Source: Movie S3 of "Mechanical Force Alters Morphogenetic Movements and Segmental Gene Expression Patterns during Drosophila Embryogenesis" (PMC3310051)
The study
The authors disturb living Drosophila embryos mechanically, either by laser ablation of a group of cells or by pulling with a magnetic tweezers on embryos injected with 100 nm paramagnetic beads, and examine cell movements, nuclei and segmental gene expression.

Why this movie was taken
It is the control for two companion movies in which a magnetic force is applied at the blastoderm stage. The caption is worded as if force was applied in all three movies; we take the control to be a bead-injected embryo without force, but this is not stated outright. Nuclei are labelled with H2B-EGFP (a core histone, so the signal reports chromatin), shown in grey. Single panel, zoomed-in confocal view; the matching figure uses a region in the posterior half of the dorsal side. 17 frames, printed clock 0.0 to 38.4 min, about 2.4 min apart. The white bar is probably 10 µm, as in the matching figure; its length is not given for the movie.

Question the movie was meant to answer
How do the size, shape and position of nuclei behave over this period in a control embryo?

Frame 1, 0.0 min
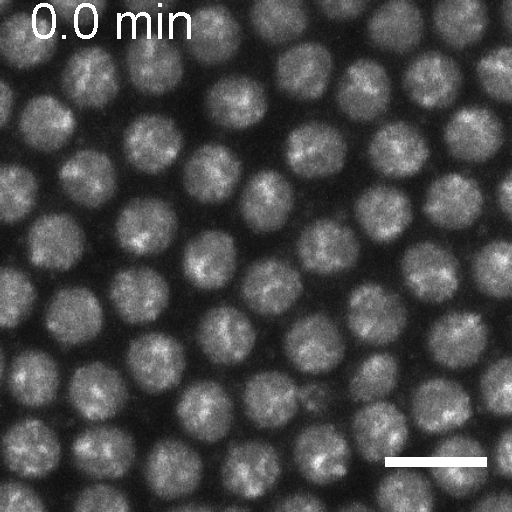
The Drosophila blastoderm is a single layer of nuclei held just beneath the embryo's surface. From other work, these nuclei arise from rapid, synchronous divisions without cytokinesis. In the long interphase of cycle 14, membrane grows down between them while microtubules and actin hold each in place and the nuclei elongate along the apical-basal axis; gastrulation then moves the tissue. H2B-EGFP reports only chromatin, so the dark spaces contain cytoplasm and any forming membranes, unseen here. This presumed unforced control asks how much nuclei change size, shape and position on their own, the baseline for judging a magnetic pull.

The nuclei are now in interphase: chromatin fills smooth, nearly round profiles, with no condensed chromosomes or mitotic plates. Most are well separated and about 5 µm across if the bar is 10 µm. That size and their packing, roughly 22 nuclei per 1000 µm², suggest cycle 14, probably during cellularization, though the label cannot show how far the membranes have advanced. Brighter patches inside many nuclei are denser chromatin, probably pericentromeric heterochromatin. The array is even but not crystalline, and two bodies stand out as abnormal: one bright nucleus is clearly smaller than its neighbours, and a faint body with a bright spot lies about 6 µm from it. The faint one could be a nucleus mostly below the focal plane or a chromatin fragment. Round outlines in this surface view do not exclude elongation in depth.

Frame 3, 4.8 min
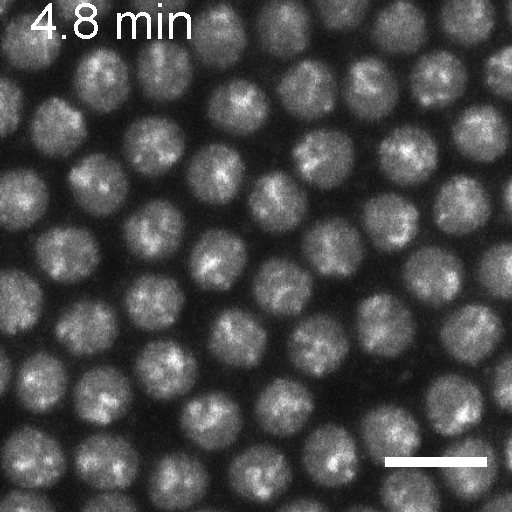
The cortex is losing nuclei from one spot while the rest of the layer holds together. The small bright nucleus is gone from its place by 2.4 min, and so is the faint body. Only one weak remnant lies between their former positions, nearer that of the small nucleus, and by 4.8 min little more than a speck sits in a nucleus-free gap. Neighbours remain sharp, so a general focus change is unlikely. This fits nuclear fallout: in other work, blastoderm nuclei left by a faulty division are expelled from the cortex and descend into the yolk, and those lost as adjacent pairs were sisters [PMC13197460]. The two bodies may be such a pair, though local degradation is possible and descent is not resolved.

The surviving nuclei stay round and interphase, with little size change, and mostly shift together by about 1 µm (if the bar is 10 µm), probably whole-layer drift. They have not closed the gap. Chromatin patches stand out more in several nuclei, perhaps from heterochromatin compaction or a slightly different depth.

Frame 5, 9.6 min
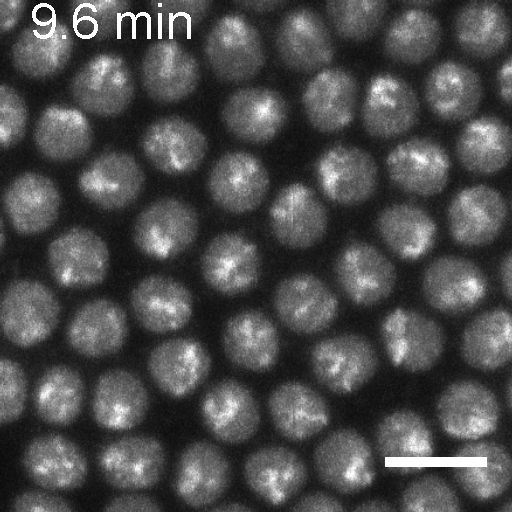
The nuclear layer is relaxing into the space left by the lost nucleus. Besides a shared drift of roughly 1.5 µm (if the bar is 10 µm), nuclei on one flank of the gap and in the rows behind them travel about 2–3 µm toward it, while nuclei on the far side move less. The gap narrows in each frame, by roughly 10% in width, but stays open; the speck inside, still faint at 7.2 min, is no longer seen. The patch as a whole does not shrink, so this is local rearrangement. Blastoderm nuclei are spaced by their microtubule asters and cortical actin, so losing one probably unbalances these forces. Uneven cortical flow could produce the same pattern.

Chromatin is also reorganising: in several nuclei the dense patches gather into a clump or bar on one side. In other work, pericentromeric heterochromatin clusters in the early embryo as zygotic transcription begins [PMC8116211], which fits, though nuclear rotation or a different depth could contribute. Nuclei change little in size; some are slightly oval. Even without presumed force, then, neighbours shift relative to one another.

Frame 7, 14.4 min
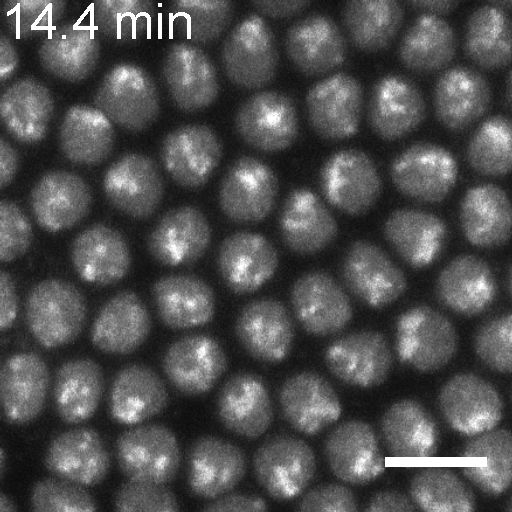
The nuclear layer now begins to compact across much of the field, so local refilling around one lost nucleus no longer accounts for the movement; tissue-scale cortical flow has been added. Over both steps, nuclei on the trailing side advance about 2–2.5 µm (if the bar is 10 µm) while those ahead move only about 0.5–1.2 µm, and the outer rows on either side converge by about 0.6 µm each. The same nuclei therefore occupy about 3% less surface. In other work, cycle 14 nuclei flow along the surface, most strongly on the dorsal side, and also move basally, which by itself packs them closer [PMC1794437]. Either could act here; imaging a slightly deeper level of the curved embryo could add to the apparent convergence.

Some nuclei deform as they crowd: one pair now nearly touches along facing edges, and several profiles are oval or wedge-shaped, probably from local squeezing or cytoskeletal pull. Mean size changes little and no nucleus divides. Many chromatin clumps keep to the same side of their nucleus, so large in-plane rotation is unlikely in these nuclei.

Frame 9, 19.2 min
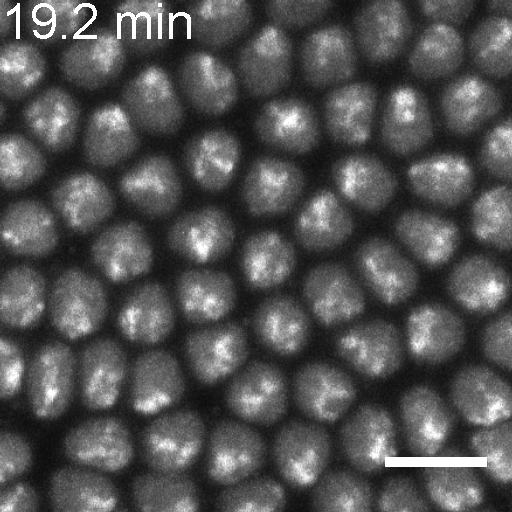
The nuclear layer keeps flowing and compacting without losing or dividing a nucleus. Trailing nuclei advance about 2–2.7 µm (if the bar is 10 µm), those ahead about 1–1.5 µm, and the flanking rows converge, by about 1.1 µm on the side nearest the former gap and 0.6 µm on the other, so the sheet shortens along and across its path by about 4% each. This persistence fits cortical flow, perhaps early morphogenetic movement, though whole-embryo drift may contribute to the shared part.

Nuclei start to slim as they crowd: their profiles lose roughly 5–10% in area, which apical-basal elongation would produce, though a section nearer the nuclear tips would too. Shapes also diverge: two neighbours on the trailing side are now narrow along the flow and long across it, while one beside them is oval along the flow. Uneven local squeezing fits this better than uniform compression.

Dense chromatin tends to sit toward the outer side of nuclei in both flanking regions, and more centrally between them. In other work, pericentromeric heterochromatin lies apically at this stage [PMC8116211], so the curved surface probably tilts these nuclei relative to the optical section; oblique slicing could also produce some ovals. In one formerly uniform nucleus a chromatin bar appears, through clustering or entry into the plane.

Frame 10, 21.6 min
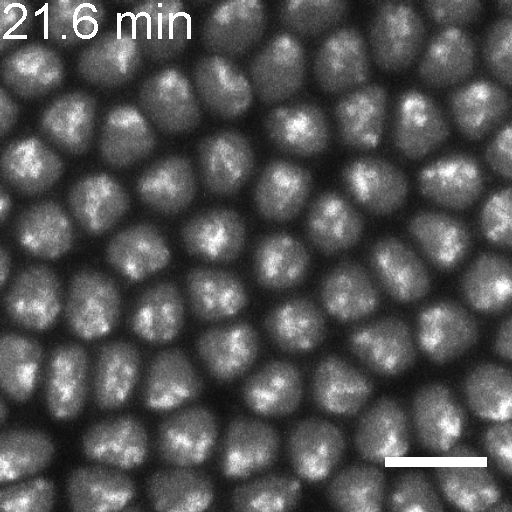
The nuclear layer is now moving faster, and its compaction is becoming mainly lateral. In this single step, nuclei on the trailing side advance about 1.5 µm (if the bar is 10 µm), while those ahead cover roughly 1.0–1.2 µm, against about 0.5–0.75 µm per step over the previous interval. The leading region is catching up, so shortening along the flow drops to about 1%, while the flanking rows each converge by about 0.4–0.5 µm, narrowing the sheet by about 2%. In other work, nuclei of the cycle 14 blastoderm stream toward the middle of the embryo and from ventral to dorsal [PMC1794437]; flow of that kind could combine both movements. Whole-embryo drift could explain only the shared part.

Nuclei keep their neighbours, and none divides or disappears, but their profiles slim again by about 5% in area. Beside the two narrowed nuclei, which stay narrow, an oval nucleus becomes wedge-shaped with its dense chromatin along the broad side. Probably uneven squeezing, or cytoskeletal pull, moulds each nucleus individually, though a shift in optical level could also alter its outline. Most chromatin clumps hold their side, arguing against widespread in-plane rotation.

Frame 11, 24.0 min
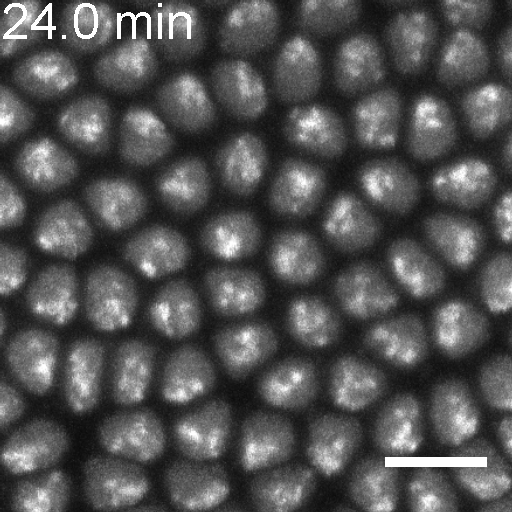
The nuclear layer now narrows across its path while travelling along it almost as a unit. Trailing nuclei advance about 1.5–1.8 µm in this step (if the bar is 10 µm) and most of those ahead about 1.4–1.5 µm, so compaction along the flow has nearly faded. The flanking rows still close in, by about 0.5–0.6 µm on the side of the narrowed pair and 0.25 µm on the other, which draws the sheet about 2.5% narrower. Shared travel could be drift of the embryo, but drift cannot bring the two flanks together; lateral tissue flow, or nuclei sinking inward on a curved surface, can.

Neighbours stay together and no nucleus divides or disappears. Profiles slim slightly further, and individual outlines keep changing. The wedge-shaped nucleus beside the narrowed pair rounds up somewhat, while a neighbour on its flank becomes more angular and another tapers toward the dark space between them. The pair stays narrow, and a nucleus in the opposite flanking region slims along the flow. Local forces, probably cytoskeletal tension and crowding, therefore seem to reshape nuclei while the sheet narrows, although tilt or optical depth could contribute. Dense chromatin mostly keeps its side, including in the rounding nucleus, so reshaping needs no large in-plane rotation.

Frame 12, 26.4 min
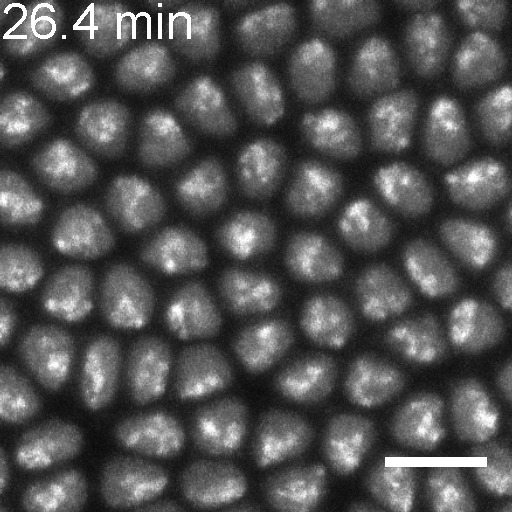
The nuclear layer now travels as one sheet, and the gradient that was compacting it along the flow is gone. Most nuclei on both the trailing and leading sides advance about 1.4–2 µm (if the bar is 10 µm), and some leading nuclei in one flank match or outpace those behind. The flanking rows converge more weakly, by roughly 0.2–0.4 µm. Whole-embryo drift and early tissue movement both remain possible.

Nuclear shape keeps fluctuating locally. The nucleus that had rounded beside the narrowed pair becomes wedge-shaped again, so its rounding was transient; an adjacent nucleus turns angular, while a formerly angular one farther ahead rounds up. Such uncoordinated, partly reversible change suggests active forces on each envelope more than steady squeezing. In other work, microtubules deform nuclei during cellularization, a plausible source here, though optical level could contribute. Dense chromatin mostly keeps its side, and no nucleus divides or disappears.

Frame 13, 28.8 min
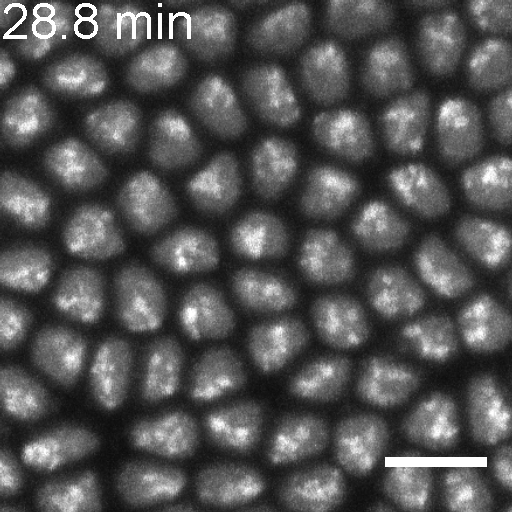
The nuclear layer is still being carried as one sheet but more slowly, and it has stopped compacting. Most nuclei advance about 1.1–1.5 µm (if the bar is 10 µm), against 1.4–2 µm in the previous step. Those ahead now go slightly farther than those behind, by perhaps 0.2 µm, and the flanking rows barely converge. The outermost row beyond the narrowed pair moves fastest, about 1.4–1.9 µm, so weak shear accompanies the transport. Whole-embryo drift alone would not produce that difference, which favours some cortical or tissue flow.

Nuclear shape remains individually driven even though crowding is no longer increasing. In the flank nearest the narrowed pair, one nucleus stretches along the flow and tapers toward the dark space; the pair stays narrow but separates slightly; their wedge-shaped neighbour keeps its wedge; and a nucleus farther away turns triangular. Local cytoskeletal pull is therefore likelier than layer-wide squeezing, though changing depth may contribute. Chromatin mostly keeps its side, and no nucleus divides or disappears.

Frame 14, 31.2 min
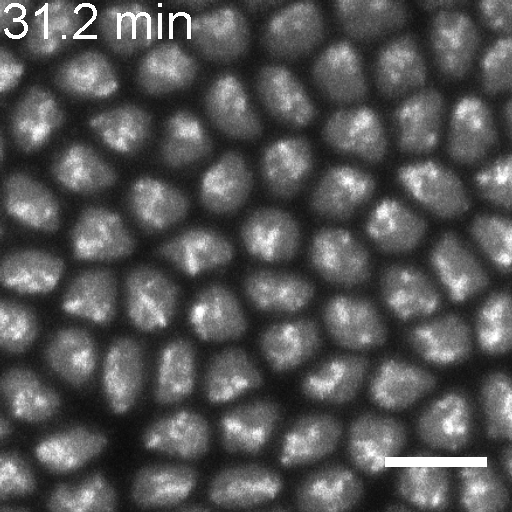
The nuclear layer has begun to stretch slightly along the direction it is moving, reversing the earlier compaction. Leading nuclei advance about 1.2–1.6 µm (if the bar is 10 µm), but most trailing ones only 0.7–1.1 µm. The flank nearest the narrowed pair still runs faster than the opposite flank, and lateral convergence is negligible. Rigid drift cannot produce this gradient, so local cortical or tissue flow probably adds to any whole-embryo motion. A switch from compaction to extension suggests the layer is deformable and the forces on it vary, though surface curvature could contribute.

Nuclei respond individually. The triangular nucleus rounds into an oval, while two trailing nuclei draw out points toward the rear and one near the leading flank tapers forward. A central nucleus lengthens along the flow; the pair stays narrow. These mixed directions fit local cytoskeletal pulling better than passive stretch alone. Dense chromatin mostly keeps its side, and no nucleus divides or drops out.

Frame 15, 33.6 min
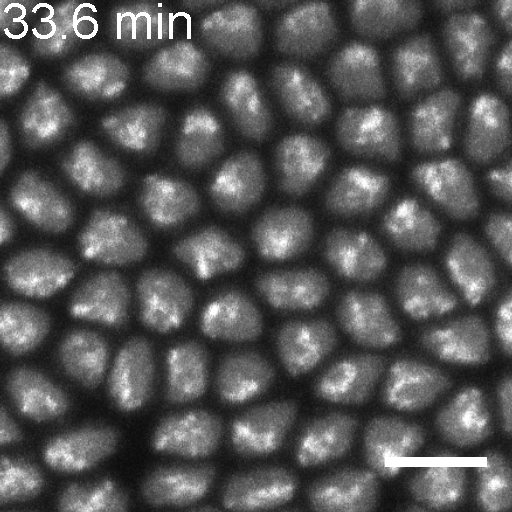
The nuclear layer keeps stretching gently along its direction of travel, so the reversal from compaction is more than a one-frame fluctuation. Leading nuclei advance about 1.3–1.7 µm (if the bar is 10 µm) and most trailing ones about 0.8–1.3 µm, widening their spacing by only around 1% across the field. The outermost row beyond the narrowed pair still tends to run ahead of the opposite outer row. This sustained gradient fits slow tissue or cortical flow added to shared drift, though curvature could contribute.

Nuclei continue to reshape singly. The central tapered nucleus draws in its rear point and becomes more triangular, one of the narrowed pair broadens slightly, and several leading nuclei gain corners and flatter sides. Cytoskeletal pull or confinement by growing, unlabelled membranes is plausible; a depth change could also contribute. One leading nucleus shows its dense chromatin more clearly as a curved band, perhaps through clustering or entry into the plane. No nucleus divides or drops out.

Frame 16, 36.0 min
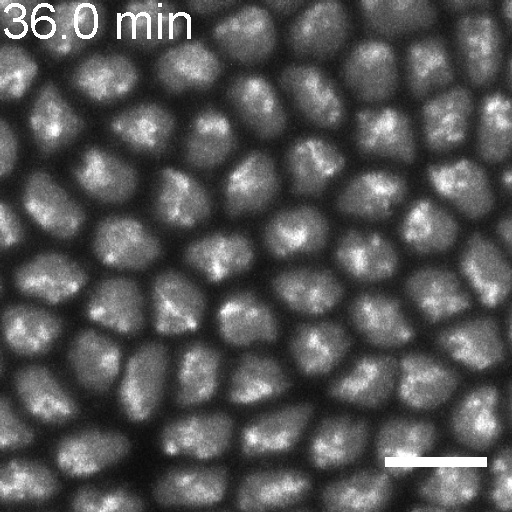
The nuclear layer is again carried forward nearly as one sheet, and its stretching along the flow has weakened. Most nuclei advance about 1.1–1.4 µm (if the bar is 10 µm); only a few at the trailing edge cover as little as 0.8 µm, and the two outer flanks now move at similar speeds. The layer's strain is therefore small and changeable on top of persistent transport, which could be slow tissue flow or drift of the embryo.

Several trailing nuclei also shift sideways by about 0.5–0.7 µm, toward the narrowed pair's flank. The rear member of that pair slides this way and lengthens slightly while its partner barely follows, suggesting local cytoskeletal force or cortical flow rather than simple drift. Elsewhere, the flattest central nucleus broadens into an oval and a rear-tapered leading nucleus becomes blunter, so these deformations are partly reversible, though a depth change could contribute. Two leading nuclei remain nearly touching along flattened faces, consistent with mutual confinement. No nucleus divides or drops out.

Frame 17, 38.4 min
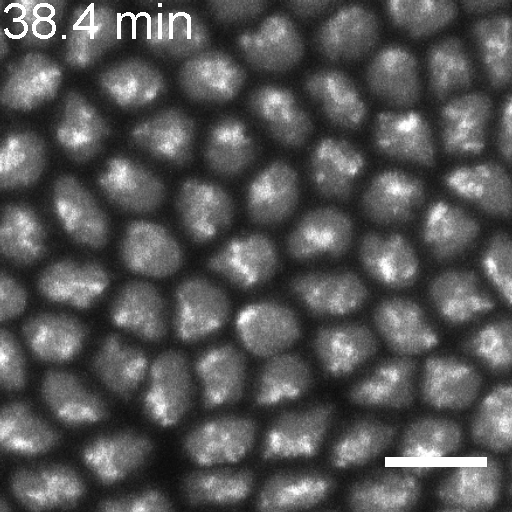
The nuclear layer suddenly speeds up and compacts again, along its path and across it by about 1% each. Most nuclei advance about 1.9–2.7 µm (if the bar is 10 µm), nearly double the previous step. In the flank opposite the narrowed pair, trailing nuclei outrun leading ones by roughly 0.5 µm or more, while the pair's flank moves almost uniformly. Trailing and central nuclei also veer about 0.4–1.0 µm toward the pair's flank, leading ones about half as much. Real tissue flow, perhaps the start of gastrulation movements, could explain this non-uniform surge, with whole-embryo motion adding to it.

Nuclei still reshape individually: one angular central nucleus rounds up as its dense chromatin shrinks to a small cap, its neighbour draws out a rear point, and the narrowed pair's forward member broadens. Changing depth may contribute.

Over the series, nuclei in this presumed control lose roughly a tenth to a quarter of their profile area, mostly while the sheet was packing closer, and recover little of it; median aspect ratio rises from about 1.1 to 1.3, and nuclei travel over 15 µm. Smaller profiles, displacement or deformation alone therefore cannot identify an effect of magnetic force.

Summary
The blastoderm is a single sheet of nuclei spaced by microtubule asters, cortical actin and, in cycle 14, ingrowing membranes (all unlabelled here; known from other work). H2B-EGFP shows interphase chromatin throughout, with no mitosis. By 2.4 min the sheet loses a small nucleus and a faint body near it; a weak remnant of one of them dwindles to a speck and is gone by 9.6 min, probably by fallout toward the yolk. Neighbours partly close the gap to 9.6 min while the patch as a whole keeps its area. From about 12 to 26 min the sheet compacts by about 14% in area, at first both along and across its path and from 21.6 min mainly across it. It stretches slightly along its path at 31.2–33.6 min, then surges and compacts again at 38.4 min. Meanwhile round nuclei slim and become oval, angular or tapered, and dense chromatin gathers into clumps, mostly keeping its side. In other work, cycle 14 nuclei flow up to 20 µm along the surface, most strongly dorsally, and sink 5–8 µm basally [PMC1794437]; both would crowd the sheet. Shared travel may also include embryo drift.

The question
The movie answers this partly. Nuclear size in the optical section does not stay constant: profiles start about 5.2 µm across if the bar is 10 µm, shrink mainly between 14 and 24 min to about 4.5 µm, and recover only slightly (4.6 µm at the end). The area lost is about 20–25% by half-maximum outlines and nearer 10–15% at a fixed brightness. Elongation in depth would slim nuclei this way, but a different section level could too. Shape changes steadily: median aspect ratio rises from 1.1 to 1.3, a narrowed pair is clear by 19.2 min, and many angular profiles appear by 31.2–38.4 min. Tracked nuclei travel about 17–19 µm but largely keep their neighbours. The force movies last only about 10 min; over the first 9.6 min here, nuclei move about 1.4–3.8 µm and profile area changes by about 6% or less, though the stages may not match. Volume and depth are unseen, shared sheet motion cannot be separated from embryo drift, and the no-force status is inferred. One embryo gives no measure of variability.

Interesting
1. Two small bodies vanish between 0.0 and 9.6 min without visible division. They could be sister nuclei from a faulty cycle 13 division being culled; in other work, nuclei lost as adjacent pairs were sisters [PMC13197460]. Confidence: moderate for loss from this plane, low for its cause. Test: start imaging before the last division, with z-stacks and a centrosome marker.

2. Dense chromatin sits toward the outer side of nuclei in both flanks (clearest at 14.4–21.6 min). Apical heterochromatin [PMC8116211] in nuclei tilted by embryo curvature would explain this. Confidence: high for the pattern, moderate for the explanation. Test: 3D imaging with an HP1 or centromere marker.

3. Adjacent nuclei deform in different directions, and some recover: one beside the narrowed pair becomes wedge-shaped at 21.6 min, eases slightly at 24.0 min, is a clear wedge from 26.4 to 31.2 min, and is rounder at 33.6 min. Local microtubule forces could act on each envelope. Confidence: moderate, since depth changes could mimic this. Test: image the envelope, microtubules and membranes in 3D, then depolymerise microtubules with colcemid.

